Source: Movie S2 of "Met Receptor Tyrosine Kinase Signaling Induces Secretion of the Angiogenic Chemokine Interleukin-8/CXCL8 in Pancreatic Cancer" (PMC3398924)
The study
The authors use lentiviral shRNAs to lower the Met receptor tyrosine kinase, whose ligand is HGF, in human pancreatic cancer lines. They compare these cells with cells carrying a non-targeting shRNA, in culture and as tumours in mice.

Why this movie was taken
It belongs to a live-imaging test of single-cell movement on collagen I, a matrix protein abundant in pancreatic tumours. The cells are ASPC-1 expressing Met shRNA-2 (MetKD-2). They were kept in 1% serum overnight, plated on collagen I-coated glass-bottom dishes and left to adhere for 1 h before treatment. The text implies treatment with 100 ng/mL HGF, but the caption does not say so. Companion movies show non-targeting control cells and a second knockdown line. Single greyscale transmitted-light panel (looks like phase contrast), no fluorescent marker. One frame every 2 min, 0-120 min, 61 frames; no scale bar or printed clock. The large round objects are not identified in the paper.

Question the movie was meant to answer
How do individual Met-knockdown cells behave on collagen I over two hours, and how far, if at all, do they travel?

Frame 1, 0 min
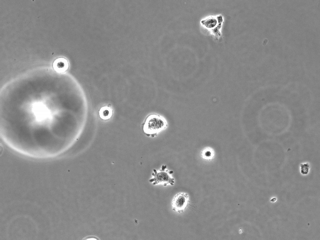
These are single human pancreatic cancer cells (ASPC-1) that have been on collagen I for about an hour, with little of the receptor Met left to sense HGF. In adherent cells generally, collagen-binding integrins such as α2β1 anchor the cell, while Rac-driven actin assembly pushes the edge out and myosin contraction pulls the body after it. In many epithelial and carcinoma cells, HGF-activated Met boosts this cycle through PI3K, MAPK and Rac, promoting spreading and scattering. The movie asks how far cells travel when that input is reduced; HGF was probably added, but the caption does not say so. Knockdown is rarely complete, and integrin signalling should remain.

The cells start at different stages of attachment. Several are still compact and tall, refracting light into a bright halo around a small dark centre; these could be weakly attached or dying. The larger cell near the centre is also thick, with only a few small knobs at its margin. Below it, a flatter cell extends short, blunt projections around much of its edge, with no clear front, and the uppermost cell is angular and more spread. The cells are well separated, so neighbours should hinder them little. The huge sphere is unidentified, perhaps a droplet or bubble. One frame cannot show migration.

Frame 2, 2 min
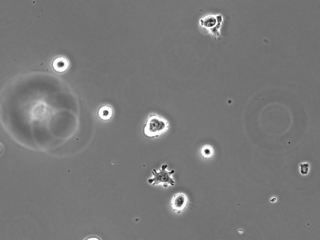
The attached cells are remodelling their edges without going anywhere yet. The flatter cell below the central one keeps the same set of arms over these two minutes; several of them swell at their dark tips, and the one on the left reaches slightly farther, while the cell body stays put. Arms pointing in several directions suggest that local actin-driven protrusion and myosin-driven retraction are competing around the margin, with no side yet winning as a front. The illumination or focus changes between these two frames, so some of the darkening may be optical, but the longer left arm is not. So low Met has not abolished edge activity, as residual Met, integrins or serum factors could sustain it.

The central cell has become more triangular, and its small basal knobs are less evident, perhaps through retraction or spreading, although the same optical change could also hide them. The compact, bright cells remain round; the one to its right shifts a little without protruding, which fits loose attachment and wobbling in place better than crawling.

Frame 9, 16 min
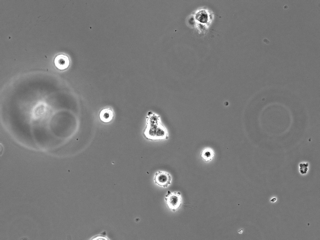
The cells are changing shape by extending and retracting their edges, and two of them begin to travel. In the star-shaped cell, retraction has won: its arms shorten progressively from about 6 min, and by 16 min it is compact and bright-rimmed, with its centre nearly where it began. Myosin contraction probably outpaced actin assembly once the weakly anchored arms lost their grip; rounding before division or early death is also possible.

The central cell does the opposite. After 8 min it breaks its near-triangular symmetry, pushing a broad, dark-tipped lobe upward. Granular cytoplasm fills the lobe while the base holds its place, so this is elongation, with no rear retraction yet.

The lowest cell moves by over a third of its width toward its rounding neighbour and grows knobs on that side. Fine straight threads stay on the collagen at the side it is leaving, as retraction fibres do, so this is probably adhesive crawling rather than drift. The uppermost cell shifts by a similar fraction of its width, with a thin lobe on the leading side. The bright round cells only jitter. Low Met therefore leaves protrusion and some crawling possible, but without a control this cannot show how much is lost.

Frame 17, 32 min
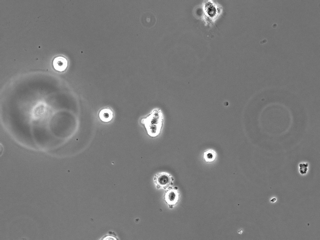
Two cells now make real headway, while the central cell finally completes the step it had begun. Its tip narrows and advances until about 22 min, then stalls; the broad base tapers, and between 26 and 30 min its rear pulls forward, leaving a blunt side knob. Rear contraction by myosin and release of integrin adhesions probably drive this abrupt shift, yet the cell gains only a small fraction of its length and loses its dark tip.

The uppermost cell travels steadily by nearly half its width, trailing a ragged fringe, and the cell cut off by the lower border also advances. Fixed debris argues against stage drift, so low Met still permits some crawling.

The lowest cell rounds up smoothly, meets its neighbour, then sprouts knobs again. That neighbour, formerly star-shaped, also regains knobs without dividing. Its rounding therefore looks more like pausing between protrusive bouts, though blebbing from stress remains possible. The bright round cells still only jitter.

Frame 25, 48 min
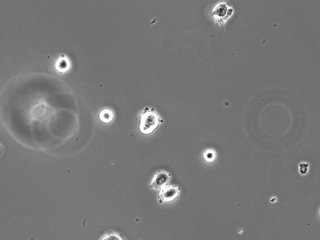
The attached cells keep swapping one protrusion for another, so most spend their activity reshaping on the spot. The central cell gives up its elongated form: its upper end pulls back by 38 min, the side knob is largely absorbed, and from 42 min dark knobs sprout along the broad upper margin while the base barely moves. Cortical myosin tension probably shortens the cell before actin pushes out new sites, although blebs could look similar.

The lower cell of the pair withdraws its outer knob after 34 min, rounds, then re-elongates by 46 min along a different axis with knobs at both ends. It stays against its partner, which turns more angular, so contact does not silence their edges.

The uppermost cell again crawls about half its width, a dark lobe growing at its front. The bright round cell above the sphere stops looking inert: small knobs appear on its sphere-facing side at 44-46 min, its dark centre widens, and by 48 min a further knob sits at the opposite end. It has not moved yet, so this looks like late attachment with protrusion at two poles.

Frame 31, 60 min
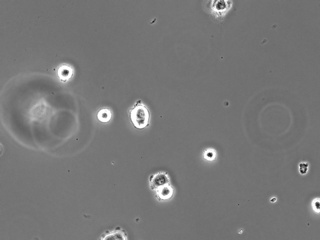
The central cell now translocates rather than only reshaping. It absorbs its side knob by 50 min and confines protrusion mostly to its upper end, where dark knobs merge, split and end as one short tip. The whole body, base included, shifts obliquely by about half its width in small steps, without an obvious trailing tail. Protrusion at one end plus rear release probably drives this; the short-lived knobs could be pressure-driven blebs rather than actin-rich ruffles.

The bright cell above the sphere resolves its two-ended state: it lengthens toward the sphere, its far knob fades by 52-54 min while the sphere-side knobs remain, and the body then moves that way, fastest at 52-54 min. Knobs on the leading side before the move favour active movement, but the cell ends rounder, so weakly attached rolling remains possible.

The paired cells stay in contact; the lower rounds again while the upper sprouts knobs. The uppermost cell changes course and crawls partly out of view while the dark lobe that had marked its earlier front fades, as expected if that front is abandoned. A further round cell enters from the right border from about 48 min and keeps moving inward.

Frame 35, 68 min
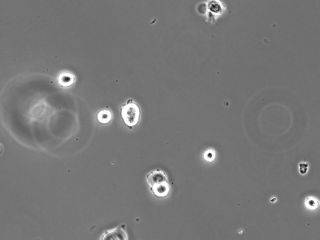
The central cell keeps translocating, but sideways to its long axis: it moves about half its width toward the compact cell beside it, pausing briefly after 62 min. Its knobs spread over the upper shoulder on the leading side, then by 68 min sit at both ends. Sustained protrusion at the upper end therefore does not explain its travel, weakening my 60 min reading; a thin leading edge hidden by the halo or shifting adhesions could. The compact neighbour and debris stay put, arguing against stage drift.

The bright cell above the sphere continues along the sphere's edge in modest steps, then elongates. This persistence supports crawling, though loose rolling remains possible.

The uppermost cell turns again and re-enters view, shifting toward the smooth, rounded lobe on its flank. A similar lobe has been visible there, faint or distinct, in most frames since about 10 min, so it outlasts a typical bleb that swells and is pulled back; a stable bleb or thin lamella carried with the cell is more likely. The lower-border cell replaces its knobs with an angular projection, probably by actin-driven extension. The pair shifts slightly together without separating, consistent with cell-cell adhesion. With Met lowered, some cells still move while others remain stationary.

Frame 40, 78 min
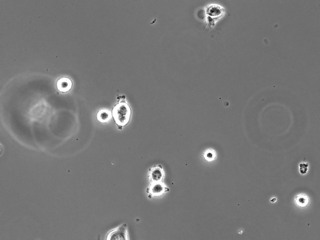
The central cell keeps moving sideways to its long axis, advancing steadily after 70 min by about half its width until its margin meets the stationary compact neighbour. Its upper knobs meanwhile gather on a short stalk by 76-78 min, still across the direction of travel. Protrusion and displacement are again uncoupled, so adhesions turning over beneath the body, or a hidden thin edge, probably carry it.

The upper cell of the pair draws in its angular side and the lower sprouts knobs on both flanks. Their centres move apart, leaving a waist, but they remain joined.

The uppermost cell moves farther back into view after briefly extending a pointed side arm that retracts by 78 min, so its crawling lacks lasting direction. The round cell that came in across the right border continues inward, gliding more than half its width without obvious knobs. Loose rolling is plausible, though the round cell right of centre stays still and the lower-border cell shifts the opposite way, arguing against uniform flow.

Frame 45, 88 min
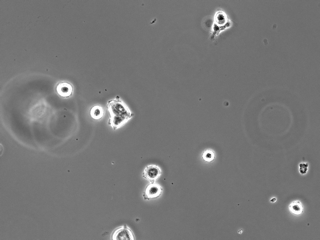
The central cell stops its steady sideways travel and spreads instead. It first becomes a spindle with knobs at both ends at 80 min, absorbs its upper stalk by 82 min, then pushes out a pointed corner on the side away from its compact neighbour. By 88 min it is angular with a thinner halo, as expected if it has flattened. New collagen adhesions probably hold the corners while actomyosin pulls the edges between them taut, leaving a notch facing the neighbour. That neighbour shifts away by about half its width and a gap opens, so the contact was brief; pushing may have started its movement, but not the later separation.

The pair also pulls apart until only a narrow contact remains, suggesting weakened adhesion, though not complete scattering. The uppermost cell's body rounds up and advances as its dark process lengthens and forks, so protrusion and body shape are controlled separately.

The far-right round cell keeps moving but now becomes angular with small knobs, which weakens my loose-rolling reading.

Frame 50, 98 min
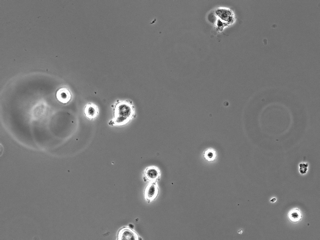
The central cell cannot hold the spread shape it had just gained. Its angular outline lasts until about 92 min; between 94 and 96 min the upper and outer corners collapse into a smooth, thick-haloed body fringed with small knobs, leaving one knobbed tail on the side facing its compact neighbour. Corner adhesions probably failed under myosin tension, and the remaining one still tethers the cell. The body shifts slightly away from that neighbour, reversing its earlier direction, so the flattening was a brief bout rather than stable spreading.

The neighbour shows a knob at 92 min, then moves farther off by roughly a third of its width, consistent with its own crawling. The lower cell of the pair absorbs its flank knobs and stretches into a spindle from 94 min, still joined at one tip. The uppermost cell does the opposite of the central one: its forked process shortens while its body broadens and flattens.

The far-right cell advances half its width while rounding up again, so rolling remains possible.

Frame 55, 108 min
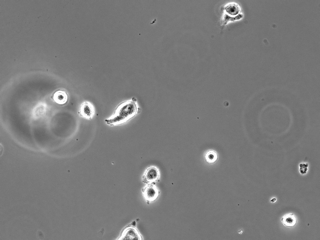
The central cell rebuilds a long axis, but stretching replaces travel. Its tethering tail narrows and lengthens toward the compact neighbour, most clearly from 102 to 104 min, while knobs scattered along the opposite shoulder give way to one dark tip by 106-108 min. Both ends reach outward and the body's centre barely moves. Actin assembly and fresh collagen grip at two opposing poles would explain this stalemate. The advancing tail tip corrects my 98 min view of it as only a leftover tether.

The uppermost cell switches abruptly: between 100 and 102 min its smooth side lobe fades to a faint outline and its body rounds up, then shifts by nearly half its width while the forked process stays splayed behind. Myosin contraction probably draws the body in while the process stays attached.

The pair's lower cell loses its spindle shape within 2-4 min yet keeps contact. The lower-border cell rises into a knob-tipped peak. The far-right cell advances another half-width, turning angular again, which favours crawling over rolling.

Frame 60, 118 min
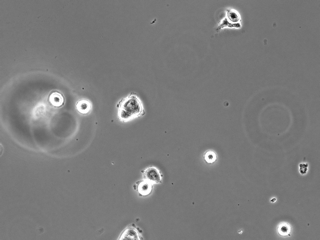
The central cell breaks its two-ended stalemate by giving up the tail. From about 110-112 min the tail shortens toward the body in two abrupt steps, at 110-112 and 116-118 min, leaving a broad, compact cell fringed with small knobs. The opposite edge advances much less than the tail retracts, so the centre shifts only modestly away from the compact neighbour. Lost collagen grip at the tail tip, followed by myosin-driven shortening, probably explains this; the steps fit adhesions failing one after another. The neighbour itself stretches into a two-tipped spindle by 112 min, then rounds up.

The pair draws closer rather than scattering: the lower cell rounds and swings around its partner, keeping knobs on its free flank, while the upper cell becomes angular.

The uppermost cell reverses: its body, which had been drawing away from the splayed process, moves back toward it by about a quarter of its width. The process that trailed until 108 min now lies ahead and, still attached, probably provides traction. The far-right cell also keeps moving but rounds up again, leaving crawling versus rolling unresolved.

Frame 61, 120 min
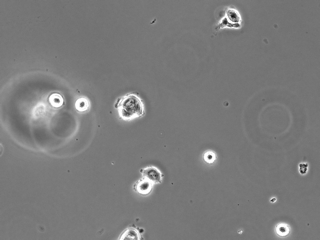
The central cell has given up its tail and now re-extends its edge on the spot. It rounds further, the knob at its lower outer corner shrinks, and a short, dark, bar-like fold lifts from the flank facing its compact neighbour, while its centre hardly moves. An elongated fold fits an actin-rich ruffle curling off the collagen better than a spherical, pressure-driven bleb, though two minutes cannot settle this.

The pair stays joined; the lower cell's flank knobs shrink as its partner's outer knob becomes more distinct. The lower-border cell's knob also darkens and enlarges. The compact neighbour and far-right cell shift only slightly.

Over two hours the low-Met cells moved in contrasting ways. The central and uppermost cells paused and reversed, and the uppermost looped back over much of its path. The cell above the sphere, the far-right cell, the lower-border cell and the lower cell of the pair instead held fairly steady headings for an hour or more, though slowly. One round cell barely moved, and the pair never fully separated after meeting. Protrusion, contraction and direction therefore all persist in some cells, while broad flattening rarely lasts. Whether reduced Met causes this needs comparison with control cells.

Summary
Crawling needs actin-driven protrusion, integrin grip on collagen and myosin-driven rear release, normally boosted by HGF-activated Met. With Met lowered, these cells still cycled through such shape changes but seldom stayed spread. In the first 32 min the star-shaped cell withdrew its arms, and the central cell elongated before its rear pulled forward. The lowest cell crawled to its neighbour, leaving fine threads like retraction fibres, and the two were in contact by 32 min. The central cell then translocated from about 50 to 78 min, spread by 88 min and collapsed at 94-96 min. It extended a tail until about 108 min, withdrew it in two steps from 110 min and ended compact with a small fold. The uppermost cell repeatedly advanced and turned. Some round cells began moving late: the one above the sphere from about 50 min, the compact neighbour after about 80 min. Another entered at the right from about 48 min and kept going; another stayed put. I saw no division. Failed adhesion or excess myosin tension probably explains the repeated collapse, but neither was measured.

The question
Individual cells change shape constantly and travel modestly and unevenly. Comparing 0 and 120 min, the central and uppermost cells end roughly one cell width from their starts. The lower cell of the pair and the cell above the sphere end about two of their smaller widths away, and the compact neighbour nearly two; the lower cell's partner ends about half a width away, and the round cell right of centre barely moves. The far-right cell covers over two widths in its last hour. Headings differ: the uppermost cell loops, while the cell above the sphere, the lower cell of the pair, the lower-border and far-right cells keep fairly straight courses.

The companion control movie shows flatter cells, and four of those followed travel at least 1.5 times as far as the furthest cell here if magnification is equal; other controls stay near their starts. The second knockdown line gives intermediate-to-short distances. This fits reduced travel with low Met, and other work found that HGF raises AsPC-1 migration through pores about 3.4-fold [PMC2363826]. One field per line cannot prove it: there is no scale bar, edge cells leave view, round cells might drift, and HGF treatment is unconfirmed.

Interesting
1. The central cell moved sideways to its visible knobs (60-78 min). A thin hidden lamella or adhesion turnover beneath the body might drive it. The mismatch is clear; the mechanism is a guess. TIRF imaging of LifeAct and paxillin, with Arp2/3 or myosin inhibition, would test it.

2. The lower two cells stayed joined from 32 min while one swung around its partner. Low Met might preserve adhesion, but the comparison is weak: two control pairs also kept contact for roughly 40 min before parting, one pair in the second knockdown line parted after about 25 min, and AsPC-1 colonies showed no clear scattering response to HGF in other work [PMC2363826]. Confidence is very low. Compare many contact lifetimes, with E-cadherin imaging, blockade and shRNA-resistant Met rescue.

3. Several round cells travelled without obvious spreading, including the far-right cell from its entry at about 48 min to 120 min. This could be weakly adhesive, amoeboid-like crawling or rolling. Opposed directions and a stationary round cell give moderate confidence that movement is not uniform drift; confidence in mechanism is low. Track co-plated beads, image cortical actin and blebs, and block β1 integrin or ROCK.

